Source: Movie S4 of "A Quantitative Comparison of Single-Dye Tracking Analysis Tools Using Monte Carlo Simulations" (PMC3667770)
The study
The authors compare two ways of extracting diffusion coefficients from short single-particle trajectories, mean-square displacement and jump distance, using simulations, then study endogenous LPS receptors (CD14 and TLR4) on live mouse macrophages.

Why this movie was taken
It is a typical experimental recording, the band-pass-filtered version of Movie S3. Wild-type macrophages (the methods name the RAW 264.7 line; no drug is mentioned) were incubated with LPS carrying AlexaFluor 488, used to visualise the receptors, and imaged at 37°C by TIRF microscopy, which excites dye close to the coverslip. Bright spots on the dark, filtered background are detected fluorescence; cyan arrows and numbers are added by software and mark particles linked from frame to frame. Single panel, no printed clock or scale bar. Acquisition is given as 28.6 frames per second and the raw movie as 4.2 s, which does not exactly match the 151 frames here. Camera pixel 106 nm; whether the movie was rescaled is not stated.

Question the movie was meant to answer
How do individual labelled LPS particles on the cell surface behave over time, and can they be detected and followed from frame to frame?

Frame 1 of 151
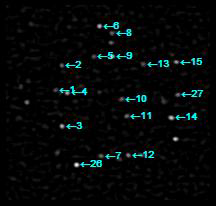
The macrophage is displaying LPS on the membrane it presses against the coverslip, where TIRF excites the AlexaFluor 488 on each ligand. LPS is a bacterial outer-membrane glycolipid. From other work, CD14, held in the outer leaflet by a GPI anchor, captures LPS and passes it to TLR4 with its partner MD-2; ligand binding pairs two TLR4 complexes and starts inflammatory signalling, and CD14 also promotes their uptake into endosomes. A lipid-anchored CD14 should diffuse readily, whereas membrane-spanning TLR4, clusters or complexes entering endocytic sites would probably move more slowly or be confined. The experiment follows the ligand's motion as a stand-in for its receptor's.

At this moment the labelled LPS is sparse: about 17 numbered particles lie mostly well apart, so most can be linked without confusion, though close pairs such as 1 and 4 could be swapped. Several particles, including 3, 14 and an unnumbered one below 14, are much brighter than 10 or 13. They may carry more dye, as LPS aggregates or clustered receptors, or sit closer to the glass. The label cannot tell CD14 from TLR4, or bound LPS from LPS stuck to glass, and one frame says nothing yet about mobility.

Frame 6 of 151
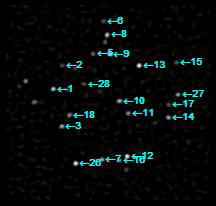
Over these five frame steps, about 0.17 s, the LPS-carrying complexes already differ in mobility. Particles 2, 3, 15 and 27 barely leave their starting points, 14 shifts a little, and 6, 8, 10 and 13 move clearly, 6 by about 0.7 µm overall. Particle 10 ends near its start only because it wanders out and part of the way back. The movers probably ride receptors free in a fluid membrane, jostled by lipids and neighbours. The still ones may be corralled by cortical actin, held in a cluster, or be LPS stuck to glass. Five steps are too few to separate these, or CD14 from TLR4.

Brightness swings within single frames: 13 goes from faint to bright, dims, then recovers, and 6 drops out of tracking and returns. My earlier reading of brightness as dye load was therefore too strong. Blinking, small height changes or motion during the exposure could explain it; threefold swings are too large for photon noise alone. The bright unnumbered particle below 14 dims almost in place and is then lost, suggesting bleaching or blinking more than lateral escape; endocytosis normally takes much longer.

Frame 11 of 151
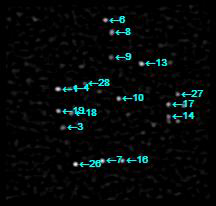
The LPS-carrying complexes keep wandering in the membrane, and the paths of the movers look mostly like diffusion. Particle 8 steps back, then reverses and travels further, and 10, as mobile as before, likewise moves one way before turning round, as expected for receptors buffeted by lipids rather than hauled by a motor. Particle 1 creeps steadily toward 4, but a random walk can look directed over five steps. Particles 14, 17 and 27 hold position, which strengthens the case for anchored, confined or glass-stuck LPS. Mobility is not a fixed label, though: 6 now moves less than before, through chance or real changes in binding or confinement.

Particle 12 is still bright one frame before it vanishes, an abrupt loss that fits single-dye bleaching or blinking better than gradual uptake. Particle 2, which has not shifted measurably since frame 1, fades as abruptly at frame 11. Particles 13 and 26 dim and recover, and 18 is lost for three frames and then re-linked nearby, so a broken track need not mean the LPS has left the surface.

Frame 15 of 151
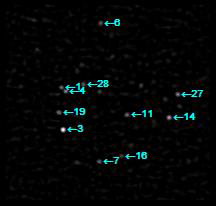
The macrophage's visible LPS thins out over these four frame steps (about 0.14 s), with tracked particles falling from 17 to 11, but this is probably dye flicker and detection loss more than uptake. Faint spots persist near the last positions of 8, 20 and 26 after their numbers disappear, so those ligands probably remain at the surface. Particle 13 stays bright, then dims almost in place and is lost; 3 brightens meanwhile, arguing against a uniform drop in illumination.

Particle 10 vanishes in a single frame while still bright, as one dye going dark or bleaching would. Particle 11, dim at frame 11 and then undetectable for two frames, comes back within about 0.1 µm of where it was tracked before, so the same ligand has recovered rather than a new one arriving.

Particles 1 and 4 roughly halve their separation, to about 0.6 µm. Chance encounters or swapped identities suffice; receptor pairing requires nanometre contact, which this spacing cannot show. Particle 6 again moves clearly while 27 stays fixed, supporting a contrast between mobile and confined or stuck LPS.

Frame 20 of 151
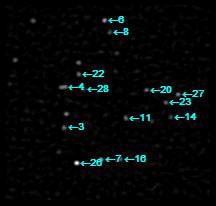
The two LPS carriers 1 and 4 now come within optical resolution of each other on the macrophage surface: their signals overlap, look like one round spot at frame 18, then lengthen again in changing orientations. The elongation suggests two emitters still slightly apart and moving relative to each other. That fits a close encounter or loose co-confinement, and does not show TLR4 pairing; only number 4 survives, so its identity is now uncertain.

Earlier losses prove largely reversible, supporting flicker over uptake. Particle 26 recovers and becomes the brightest, 8 and 20 return near their faint remnants, and 18 reappears bright, fades, then leaves a bright unnumbered spot close by. Meanwhile 14 dims almost in place and 3 fluctuates, so brightness still cannot measure cluster size.

Particle 11 makes only small steps around its usual place and 6 continues to wander. Two kinds of holding can now be told apart: 27 keeps its position to about 25 nm, as LPS fixed to the glass or firmly anchored would, whereas 26 has wobbled over roughly 0.1–0.2 µm since the start although it is brighter and so easier to locate. That fits confinement in a small patch of membrane.

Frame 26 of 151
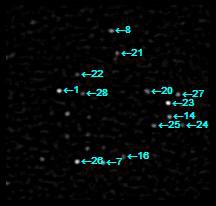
The surface population of LPS carriers turns over by flicker rather than draining: 14 are tracked at both ends of this interval, though several swapped. Particle 14 regains strength almost in place, peaks, then dims. Particle 21 alternates between bright and faint; 24 and 25 drop out and return nearby. Blinking or small height changes fit this better than uptake. Particles 6 and 11 vanish within one frame, probably dyes going dark, though rebinding or release cannot be excluded.

The close pair does not become a lasting visible complex. One compact signal, now numbered 1, stays nearly in place while its partner is no longer resolved, so bleaching, separation or true overlap all remain possible.

Particle 3, which I had grouped with the still carriers, creeps the same way at nearly every step, almost 0.9 µm in five steps, and a faint unnumbered spot continues its path. It is therefore not stuck to glass; release from confinement or drift along with membrane or cortex could explain it, as could chance diffusion. Particle 27 remains fixed, which rules out drift of the microscope stage but, if 27 sits on the glass, says nothing about whether the cell's own membrane is shifting. Particle 1's signal barely moves either, which argues against a shift of the whole cell.

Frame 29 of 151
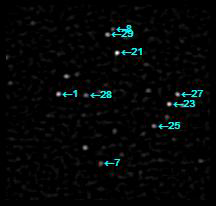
The macrophage's LPS carriers keep their places while their dyes switch, so the drop from 14 tracked particles to 9 over about 0.1 s again overstates the loss. Faint spots remain close to the last positions of 14, 16, 20 and 22, and 7 disappears for one frame, then returns nearby. Particle 21 brightens sharply with almost no lateral movement, as does an unnumbered neighbour of 7 one frame earlier, which fits emission flicker or a small height change.

Particle 26, among the brightest, vanishes in a single frame and does not return here. One-step loss favours one dye bleaching or going dark over a large multi-dye aggregate, though sudden detachment is possible.

Particle 29 appears beside 8 and the two move slightly apart. A newly visible LPS or two previously overlapping ligands separating would look alike. Particle 1 lingers, then makes a larger step, so it is not rigidly anchored; 28 also shifts, while 25 and 27 hold still.

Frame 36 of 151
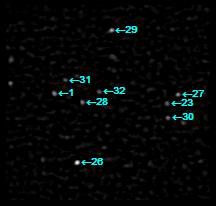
Many of the macrophage's LPS carriers stay at the surface while their emission switches, and particle 26 forces a correction: it reappears near where it was lost, nearly disappears at frame 34, then brightens again about 0.2 µm to one side. Its earlier loss was therefore not bleaching. Reversible dye blinking is the likeliest cause, though small changes in height above the glass remain possible. Likewise, 23 loses its number but leaves a faint spot nearby until it is re-linked, and 30 is probably the unnumbered carrier already present at frame 29.

Flicker is not the whole story, however. Counting unnumbered spots too, about 20 carriers were visible per frame up to frame 25, against about 12 now. Particle 27 keeps its brightness, so illumination and focus have not failed; after a second of excitation, lasting bleaching of part of the population is the likeliest reason, with detachment or uptake not excluded.

Particles 8 and 29 stop being separable. The surviving signal brightens, lengthens, and ends near 8's old position, so two ligands probably overlapped and number 29 may now mark 8. This does not show receptor pairing.

Mobility remains mixed. Particle 28 wanders and 7 reverses before vanishing while bright; 1 shifts, then lingers, suggesting temporary confinement or chance; 27 stays fixed.

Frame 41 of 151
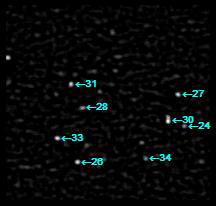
The macrophage's LPS carriers mostly stay where they were while their dyes switch. Particle 26 gives the clearest case so far: it dims, is undetectable for two frames, then returns bright within about 50 nm about 0.1 s later. Uptake and rebinding at that spot are unlikely; blinking or a brief change in height of a confined LPS fits best. Sticking to glass fits 26 less well, because over the recording so far it has wandered several times further than 27, which stays put to about 25 nm and shines steadily. Particle 1 flares, then fades to a faint spot nearby, and 29 dims almost in place.

Movers remain among fixed neighbours. Particle 28 shifts the same way for four shrinking steps, then turns back, suggesting diffusion, perhaps against a local barrier, more than transport. Particle 31 wanders as a faint spot while unnumbered, whereas 27 and dim 32 hold still.

Particle 33 appears abruptly and bright where only a faint trace stood one frame earlier, so LPS landing or a dye switching on are both possible. Particle 30 becomes two-lobed, probably from a second emitter close by, though movement during the exposure could do the same; neither shows receptor pairing.

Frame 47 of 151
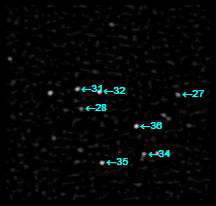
The LPS carriers again separate into wanderers and holders over about 0.2 s, while their dyes keep flickering. The sharpest change is at a holder: 32, dim until now, roughly triples its brightness in one frame at 43 and keeps the new level without moving more than about 20 nm. A dye switching on, or a second labelled LPS arriving, at a firmly fixed site would do this; ligand gathering from the surrounding membrane would not be so sudden.

Particle 29, which had dimmed almost in place, now shows up about 0.5 µm to one side and stays on that side, its spot persisting when the number drops out. It may have escaped temporary confinement, but two carriers share this small area, so the number may have passed from one to the other. Particle 31 moves irregularly toward 32 by about 1 µm, while 28 retraces its path; 27 holds still.

Particle 26 dims, is lost and returns at its usual spot, as does 35 after a one-frame gap, again favouring blinking of confined LPS. Particle 33 stays near where it appeared, then fades to a faint spot, so it was more than a passing flash. Particle 36 switches on abruptly, from landing or dye recovery.

A faint spot separates from 30 by the end, strengthening the two-emitter reading. They remain distinct, so no stable pairing is shown.

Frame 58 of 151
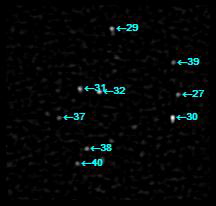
A small patch near particle 29 now shows itself to hold two LPS carriers, so the number no longer follows one molecule. At frame 48 two faint spots lie about 0.6 µm apart, one numbered 29; one frame later a single bright, slightly stretched spot sits between them, near the unnumbered one. What looks like a jump by 29 at frame 49 followed by a pause is therefore as well explained by the second carrier brightening, or by the two overlapping, as by one receptor moving and then being trapped. The spot stays almost in place afterwards, nearly vanishing around frames 56 and 57. Particle 30 also shifts away from its earlier site, then lingers from about frame 53, through temporary trapping or chance. Particles 27 and 32 stay fixed and steady.

Particle 30 becomes the brightest spot and ends elongated, so dye recovery or a second nearby emitter is likelier than proven clustering. The background darkens as 30 brightens, so part of the other spots' fading may be display scaling.

Particle 31 disappears at frames 48 and 49 and returns close by, 36 flickers in place, and 34 leaves a faint remnant. Particle 39 was visible before it was numbered, and 40 lies near 26's last position, so neither new number need mean fresh LPS binding.

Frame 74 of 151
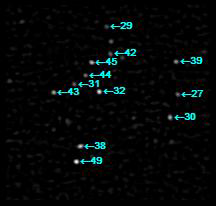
The LPS carriers stay at the surface while single dyes switch: over about 0.56 s tracked particles rise from 9 to 12, dipping to 7 at frame 71. Particle 40, near 26's old site, fades almost completely, and 49 lights up there brightly, probably the same confined LPS or another held in the same patch. Fixed 32 brightens by about half between frames 63 and 67 without moving, as if one more dye had switched on there. Particle 42 has a faint precursor. Particles 44 and 45 have no clear precursor at their positions, so landing, dye recovery or movement remain possible.

Particle 30's elongated signal changes orientation, shrinks to a compact spot at frames 64 and 65, lengthens again and is two-lobed once more at 73. That favours two nearby emitters that keep within about 0.4 µm of each other for half a second while moving relative to one another. A shared membrane compartment fits; a rigid receptor cluster does not.

Particle 31 moves away from 32, then lingers from about frame 63, disappears at 71 and returns close to the same place, consistent with transient trapping, though chance remains possible. Particle 38 wanders as it flickers, its smear at 66 perhaps motion during exposure. Particle 29's signal, still for some frames before, drifts about 0.6 µm after frame 59, while 39 only moves to and fro. Particles 27 and 32 remain fixed.

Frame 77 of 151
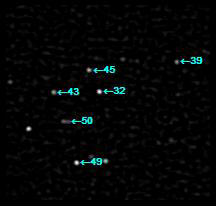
The macrophage's LPS carriers keep switching in and out of view over about 0.1 s, so the fall from 12 tracked particles to 6 again overstates loss from the surface. Particle 43 is undetectable for two frames and then returns in the same place, and 49 dims and recovers, both fitting dye blinking of confined or glass-stuck LPS. Particle 27 leaves a faint remnant. Particle 30's remaining compact spot fades over several frames before it is lost, so a height change or bleaching is possible; three frames cannot show uptake.

Particle 45 is a clear mover, stepping the same way each frame toward dimming 44. Three steps are compatible with free diffusion, and they remain distinct while 44 is visible, so no pairing is shown. Particle 50 had a faint precursor and ends stretched in two lobes, one near its previous position, from a second emitter or movement during exposure.

Two unnumbered ligands, one beside 49, appear abruptly at frame 76 and hold position into 77, through landing or dye recovery.

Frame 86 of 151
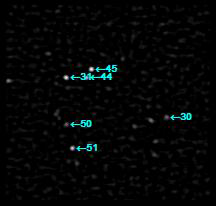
The macrophage's LPS carriers still leave and return to view by dye switching: over about 0.3 s, tracked particles rise from 6 to 10, dip to 3 at frame 85, then recover to 6. Particle 49 almost disappears, regains full brightness in place and then leaves a faint remnant. Particle 30 is re-linked by frame 80, so my earlier suggestion that it had bleached now looks unlikely.

Losses at fixed sites look different. Particle 32 drops by about a third in one step at frame 78, holds that level for seven frames without shifting, and goes dark in a single step at 85. The bright isolated ligand that appeared at frame 76 keeps the same brightness and place to within a few nanometres for four frames, then all but vanishes at 80. Such level-to-level steps are what dyes bleaching or switching off one after another produce, so 32 probably carried more than one dye; the isolated ligand may instead have detached.

Particles 44 and 45 come within about 0.5 µm of each other around frames 79 to 81, then 45 moves slightly away. This fits a chance encounter or a shared confined patch, and shows no lasting receptor pair. Particle 31 has an unnumbered neighbour close by; at frame 86 its number sits near that neighbour's earlier position, so 31 may have moved or the identities may have swapped.

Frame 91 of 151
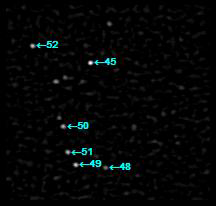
Particle 45's LPS-carrying complex now goes from pausing to moving: over about 0.17 s it holds near 44 until frame 88, then steps away from it over the next three frames, covering about 0.75 µm. Particle 44 hardly shifts before it is lost at 89, so their proximity looks more like a passing encounter or shared patch than a stable receptor pair, though diffusion alone could give so short a run. Particle 51 drifts toward 49, then slows; 48 and 49 stay nearly fixed.

Around them, dyes still switch. Particle 49 recovers fully from its faint remnant, about 0.2 µm from where it shone before. That suits blinking of LPS held in a small membrane patch, or two ligands sharing it, better than LPS stuck to glass. Particles 50 and 52 leave faint spots before being re-linked nearby, and 46 had a faint precursor. Particle 31 nearly disappears at 88, flares at 89, then leaves a faint spot as a brighter unnumbered neighbour appears at 91; either two ligands or a large step by one would fit.

An isolated ligand that flashes at frames 88 and 89 had already glowed faintly at the same place, so flicker of a carrier that was there before is likelier than a brief first contact.

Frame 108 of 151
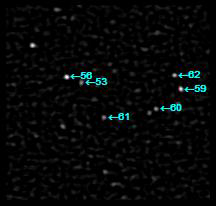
The surface population of LPS carriers now changes more in identity than in number: over about 0.6 s tracked particles go from 6 to 8 at frame 102 and back to 6, while the visible set shifts. The clearest loss is particle 49: after flickering in and out at its small patch, it gives one of its brightest flashes at frame 106 and is gone two frames later, as a dye bleaching or going dark, or a ligand detaching, would do. Much of the rest is still flicker. Particle 50 holds position and leaves a faint remnant, and 57 sits where an unnumbered ligand had shone, vanished and weakly returned. Particles 53, 56 and 60 have likely faint precursors. Particles 59, 61 and 62 light up where little stood out, so LPS landing or dye recovery are both open.

Particles 45 and 54 lie side by side at frame 94, about 0.6 µm apart, then one spot remains, and two unnumbered ligands reappear there at 102. A close encounter or shared patch fits; stable receptor pairing is not shown.

Particle 52 slides about 0.5 µm along a line at frames 101 to 104, and a bright unnumbered ligand occupies its old site at 108; going out and back along a narrow track would explain both, though a second ligand might. Particle 53 jitters with little net travel, suggesting confinement. Particle 51 shifts but gets no closer to 49, weakening any reading of its earlier drift as directed.

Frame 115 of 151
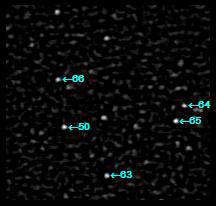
The macrophage's LPS carriers again separate into movers and holders over about 0.25 s, while most of the turnover in numbers is probably dye flicker. Particle 61 stays within about 50 nm, still shining when unnumbered at the end; 63 continues a faint precursor and also holds, both consistent with tightly confined or glass-stuck LPS. Particle 65 has a faint precursor, flares, almost fades and returns nearly in place, although the whole final frame, noise included, is displayed brighter.

Particle 64 moves about 0.7 µm outward, away from the cell's middle and in nearly a straight line, then slows. Diffusion or transient trapping would fit; so would motion confined to a narrow fold or fibre at the cell's edge. Particle 53 takes several small steps mainly one way, so I was too quick to call it confined: it may have left a corral, or its walk may look directed by chance.

Particle 56 vanishes, and a faint spot a short distance away becomes 66. One ligand moving while dark, or a second one recovering, would look alike. Particle 58 flashes on and dims at the very place where it was numbered some frames earlier, so a ligand already held there has probably blinked; brief contact with the membrane is less likely.

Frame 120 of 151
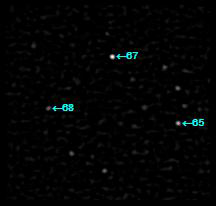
The LPS carriers barely relocate over this 0.17 s, while dye switching rewrites which of them can be tracked: numbers rise from 5 to 6 at frame 117, then fall to 3. Particle 66 dims, becomes the brightest at 117, and is gone one frame later; so abrupt a loss suggests a single dye going dark or bleaching, though detachment is possible. Particle 50 flickers, creeps slightly and disappears. Particle 67 appears faintly at 117 with no clear precursor, then brightens almost in place, so landing and dye recovery both remain open; 68 follows a faint precursor.

Particle 64 turns back and then regains its starting area, favouring diffusion or local confinement over sustained outward movement. Particle 65 makes only small steps.

Several unnumbered ligands persist nearby for three frames, including one close to 63's old site that may be 63 itself, so the visible carriers again outnumber the tracked ones. The display rescales between frames, so dimming across the field does not show loss of LPS.

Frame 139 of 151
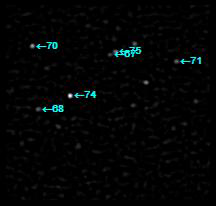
The macrophage's LPS carriers again split into travellers and holders over about 0.66 s, as dye switching lifts tracked particles from 3 to 7 at frame 129, then leaves 6. Particle 64 steps outward the same way from 129, and an unnumbered ligand at 136 and a faint one at 139 extend its path. This weakens my previous preference for local confinement: it has kept to one nearly straight line leading away from the cell's middle, as a receptor diffusing along a narrow edge fold or fibre would, and a drifting patch of membrane or cortex could also carry it. Particle 68 creeps mainly one way with reversals, while 71 and 70 stay close to where they appeared.

Particle 69 is the fastest traveller, crossing about 1.2 µm in 0.2 s toward 67 before it steps back and loses its number. It is then still about 1.5 µm away. The signal at 67 lengthens at 133 and 136, and 67 and 75 are resolved there, about 0.6 µm apart, at 139. Particle 75 is therefore more likely another ligand already close to 67 than 69 arriving; a close encounter fits, stable receptor pairing is not shown.

Particle 72 follows a faint precursor and is gone at 139. Particle 74 lights up bright from one frame to the next about 2 µm away, so a newly visible ligand is likelier than a jump. At 136 noise brightens too, so that apparent burst partly reflects display scaling.

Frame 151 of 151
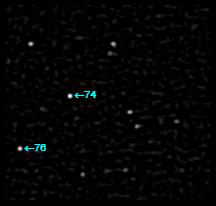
The macrophage's LPS carriers end the recording still at the surface, although tracked particles fall from 6 to 2 over about 0.42 s. Several unnumbered carriers shine at the end, including one near 70's old position that had faded and recovered. Tracks starting this late are probably also too short for the software to number.

Particles 67 and 75 merge into one elongated signal at frame 141, are resolved again at 143 and 147, and stand clearly apart by 149, with 67's site nearly unchanged and the other carrier displaced. That favours a passing encounter or shared patch over a stable receptor complex, provided identities did not swap.

Particle 74 stays bright and motionless, as confined or glass-stuck LPS would. Particle 77 disappears at 147 and returns in place, again fitting blinking. Particle 76 had a possible faint precursor; it shifts away, pauses, then steps partly back, consistent with diffusion in a small region.

Single LPS can thus be followed, but flicker breaks the paths into short pieces, so mobility is best judged from many tracks.

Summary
LPS bound to the macrophage's lower membrane reports receptor motion. From other work, GPI-anchored CD14 captures LPS and passes it to TLR4–MD-2 (PMC7904555). Over about 5.2 s at the stated frame rate (raw-movie length: 4.2 s), the labelled carriers formed a mixed population. Most wandered with reversals, as 6, 8 and 28 did, covering about 0.16 µm per frame. A few, such as 27, 32 and 74, kept their place to about 25 nm, shone more steadily, changed brightness in steps and are probably stuck to glass or firmly anchored; 27 held from frame 1 to about 75 (2.6 s). Between these, 26 and 49 flickered while wobbling within 0.1–0.2 µm, as confined receptors might. Some seemed to change state: 45 paused and then moved off around 88–91 (3.0–3.1 s). Neighbours overlapped and were often resolved again, without showing stable pairing. Tracked particles fell from 17 to 2, which overstates the loss, but visible carriers, unnumbered ones included, really did fall from about 24 to 10 per frame, much of it between frames 25 and 36 (0.8–1.2 s). Bleaching explains this better than uptake, which usually takes longer.

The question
The movie answers partly. Individual LPS particles can be detected and followed: sparse, separate spots are already linked at frame 1, 27 is followed for dozens of frames, and 6 and 8 show clear movement by frames 6–11. Taken together, the movers' displacements correspond to roughly 0.1–0.2 µm²/s if the pixel is the camera's 106 nm; CD14 on the lower membrane of RAW 264.7 cells was measured at about 0.11 µm²/s (PMC7652837). Following is interrupted, however. Particle 26 disappears and returns around frames 29–41, identities become uncertain when 1 and 4 overlap (18–20), number 29 covers two neighbouring carriers (34–49), and frame 151 shows many unnumbered spots. The movie cannot distinguish CD14 from TLR4, and cannot separate confinement from chance in short tracks.

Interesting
First, one small area repeatedly shows LPS: 26, 40 and 49 light up there from frame 1 until an abrupt, final loss just after frame 106. It wobbles and flickers more than the fixed spots, so a held receptor, or several in one receptor-rich or endocytic patch, is likelier than glass-stuck LPS. Confidence is high for recurrence, low for cause. Imaging cell-free glass, CD14-deficient cells and a clathrin marker would test this.

Second, near the cell's edge carriers keep to narrow strips, many pointing away from the cell's middle: 64 travels out along one, and 52 and 65 lie on others. Folds or fibres at the edge could guide receptors this way. Confidence is moderate for the geometry, low for the structure; a membrane or actin label alongside LPS would test it.

Third, carriers share small patches without merging: the two emitters at 30 (58–73) stay within about 0.4 µm for half a second, while 44 with 45 (79–91) and 67 with 75 (139–149) meet and part. This could be chance or shared membrane compartments; I am fairly confident that no lasting complex is shown, barring identity swaps. Two-colour LPS with labelled TLR4, comparing co-movement times with chance, would test brief pairing.

